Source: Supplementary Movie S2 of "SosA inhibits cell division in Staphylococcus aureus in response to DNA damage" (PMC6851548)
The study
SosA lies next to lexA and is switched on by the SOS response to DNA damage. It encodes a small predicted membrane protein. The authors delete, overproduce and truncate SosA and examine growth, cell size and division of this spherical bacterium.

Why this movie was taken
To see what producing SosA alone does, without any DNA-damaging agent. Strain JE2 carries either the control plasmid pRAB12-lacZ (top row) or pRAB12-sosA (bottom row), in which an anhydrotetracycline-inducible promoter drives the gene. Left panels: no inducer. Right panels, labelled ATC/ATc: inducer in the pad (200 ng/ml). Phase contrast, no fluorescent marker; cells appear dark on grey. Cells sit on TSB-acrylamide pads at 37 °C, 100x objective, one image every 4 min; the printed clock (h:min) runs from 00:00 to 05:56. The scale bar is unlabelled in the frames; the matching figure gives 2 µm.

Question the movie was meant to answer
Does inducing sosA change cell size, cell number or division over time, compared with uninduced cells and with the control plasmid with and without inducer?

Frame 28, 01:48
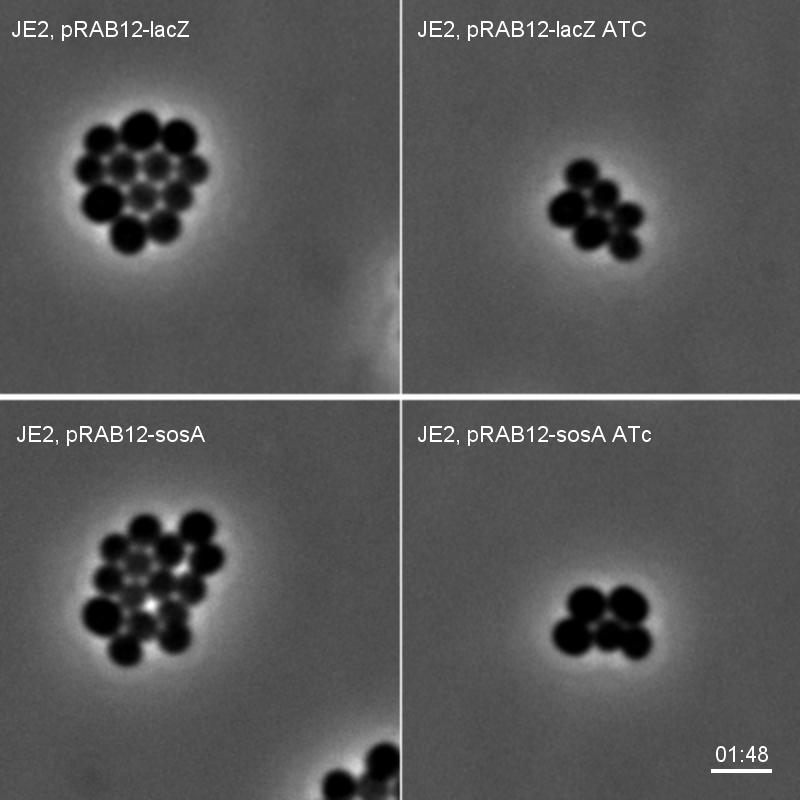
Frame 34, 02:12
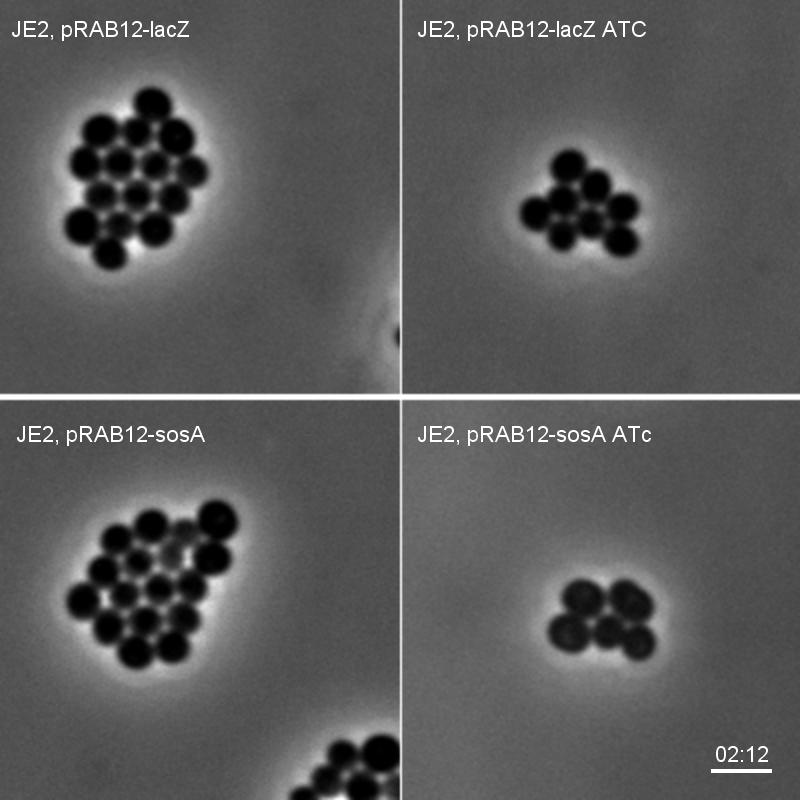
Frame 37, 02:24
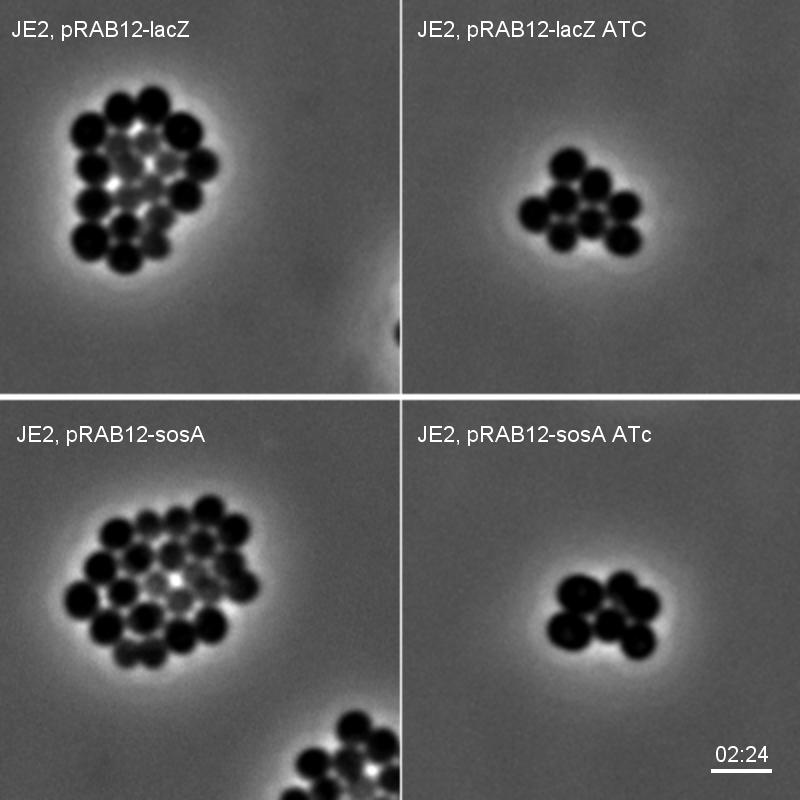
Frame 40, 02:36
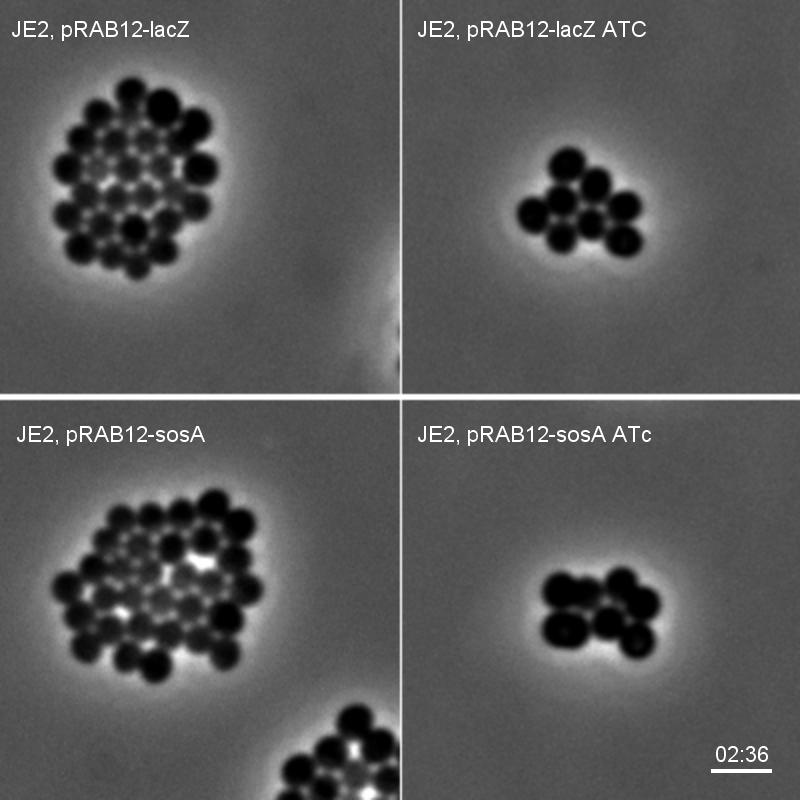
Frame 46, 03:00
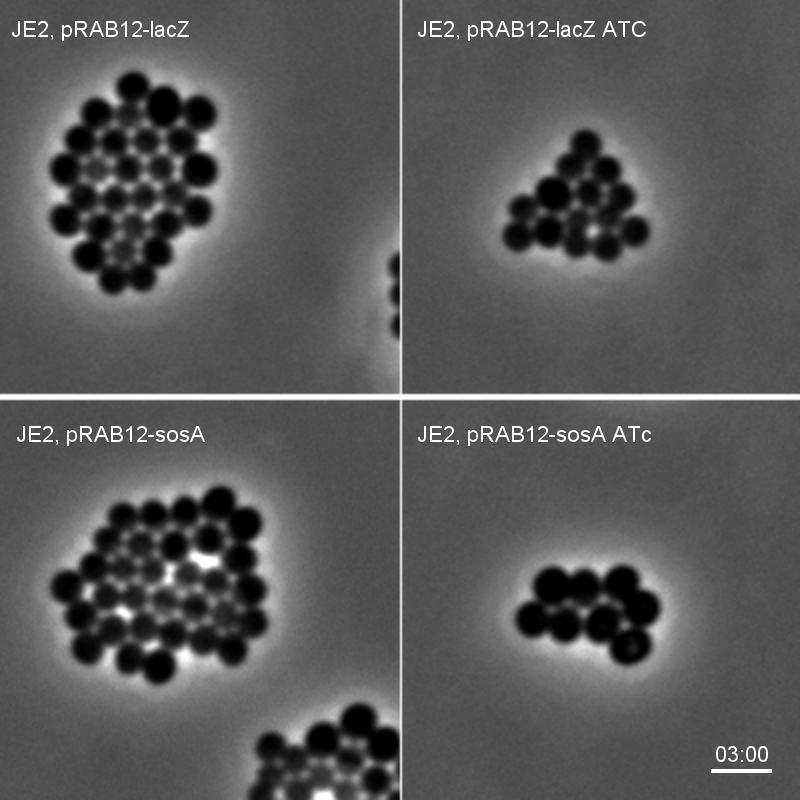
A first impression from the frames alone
Rare oversized cells stay undivided for hours without induced SosA. Seen: two cells born near 01:50 reach about 1.3 µm. One divides by 04:32; the peripheral one keeps nearly the same size for hours and only becomes oval near 05:44, while neighbours divide into smaller cells. A large dark cell also sits at the facing edge of the neighbouring microcolony late on, so the state may recur outside one lineage. Inference: because size plateaus, these cells seem to stop both growth and division, unlike a pure division brake. Spontaneous SOS, another stress state or a slow-cycling state are possible.

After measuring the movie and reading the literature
Two large undivided control cells kept growing slowly
In one untreated colony two staphylococci went 2.7 and more than 4 hours without visibly dividing, but the longer-lived one kept swelling at the pace of its undivided neighbours, so the film shows late or hidden divisions and gives no support for a dormant state.

What cannot be tested comes first: this is single-plane phase contrast without a septum dye or SOS reporter, and there is no sosA-deleted colony without drug. No cause can be established.

S. aureus roughly doubles its volume and then splits; the uninduced control colony does this in waves until roughly 04:00. Two of its cells fall out of step. The edge cell P is followed from 01:48 to the end without a visible split, and the upper cell Q from 01:52 until it splits at 04:32. Both reach about 1.4 µm when late cells have a median of about 0.9 µm. That is 2 cells in one colony of one movie.

The claimed plateau is largely a property of the colony. P enlarges 2.77-fold in apparent volume up to 04:44 and 1.10-fold after that, while the colony's area also nearly stops (1.08-fold). Compared with undivided siblings, P lies within the interquartile range in 4 of 4 windows. So for P, a stop in growth peculiar to that cell is not seen. Evidence against this reading is real: Q grew less than the colony (2.00-fold volume against 2.66-fold area), P lagged in the 02:20-02:56 wave (1.13 against 1.45), and a second edge measure gives a smaller rise. Q nevertheless doubled and then split.

Late non-division alone is not rare: approximate counts go from 16 to 18 in lacZ with inducer and from 31 to 34 in uninduced sosAd10. Late size is rare: 1 of 29 linked cells is at least 1.2 µm. Early cells reach 1.34-1.37 µm, so the size is near a normal pre-division size for uncrowded cells. The neighbouring colony's large cell is in view too briefly to count. The lacZ footage in Movie S3 is the same film, and the one independent uninduced colony there has no such cell.

Two ordinary readings remain. One is chance delay as the sealed pad runs down; about 20% of COL cells beginning Phase 1 on solid medium failed to complete it in PMC4557339. The other is a pair divided parallel to the glass, known to look superimposed (PMC7427965); Q's one-interval change into an unequal pair fits this. Spontaneous SOS remains possible but has no specific support.

Source figures 2, 3, 5 and 8 do not show this uninduced colony, and the text and legends read do not mention such cells; the images of Fig S4 could not be opened. What is left is a small, unreplicated observation.

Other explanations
1) Stacked or tilted, already divided pair (about 30%, included above). For: daughters of divisions parallel to the slide are superimposed (PMC7427965); Q resolves within one 4-min interval into an unequal pair. Against: 1.4 µm is wider than an ordinary daughter; P is near round until about f86. Needs z-stacks, none exist.
2) Spontaneous SOS with native SosA (about 8%). For: growth without visible division is the expected form. Against: nothing specific supports it; early cells reach similar size. Needs an SOS reporter and a sosA-deleted colony without drug, none available.
3) Cell-specific stop of growth and division, as the first reader inferred (about 7%). For: Q's shortfall, P's flat last 72 min. Against: P within sibling range in 4 of 4 windows; Q divides.
4) Other defect (mutation, plasmid burden, damage), about 10%. Untestable.
5) Phase-halo enlargement at colony edges as the sole cause (about 5%). Against: P rises at 3 of 3 thresholds, and Q is still large when no longer on the rim at f61-68.

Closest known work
Nearest: PMC4557339 (opened). Same: undamaged S. aureus on solid medium, volume rising through the cycle, about 20% of COL cells that began Phase 1 not completing it. Differs: strain COL; no oversized cells over hours in the passages read. What is left as new is only this anecdote: 2 JE2 plasmid-control cells with long, enlarged cycles.
PMC7427965 (opened): superimposed daughters when division is parallel to the slide; no long undivided cells in the passages read.
PMC6851548 (source, opened): swelling with MMC or induced SosA; these cells had neither.
PMC8448105 (opened): heterogeneous antibiotic-induced SOS, not spontaneous.
PMC2994835 and PMC8072944 (search results only): heterogeneous LexA-regulated expression in E. coli and Salmonella; analogy only.

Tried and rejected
Repeated frames: no zero-difference frames in any panel. Movie S3 as a repeat: same lacZ footage. My first statement that both cells grew at the colony's pace: withdrawn for Q (2.00 vs 2.66) and narrowed for P after smoothing and shorter windows. Automatic segmentation of pale interior cells: incomplete; counts by a blob counter with five overlays, still approximate. Gradient-based radii: noisier; they give P only 1.26 (f60) to 1.34 (f90) and Q 1.20 to 1.31, a smaller rise. Uninduced sosA late maxima of 1.4-1.6 µm: probably merged objects, not used. Two long links (one sosAd10 from f27, one lacZ from f38) contain abrupt size drops and are not counted as undivided.

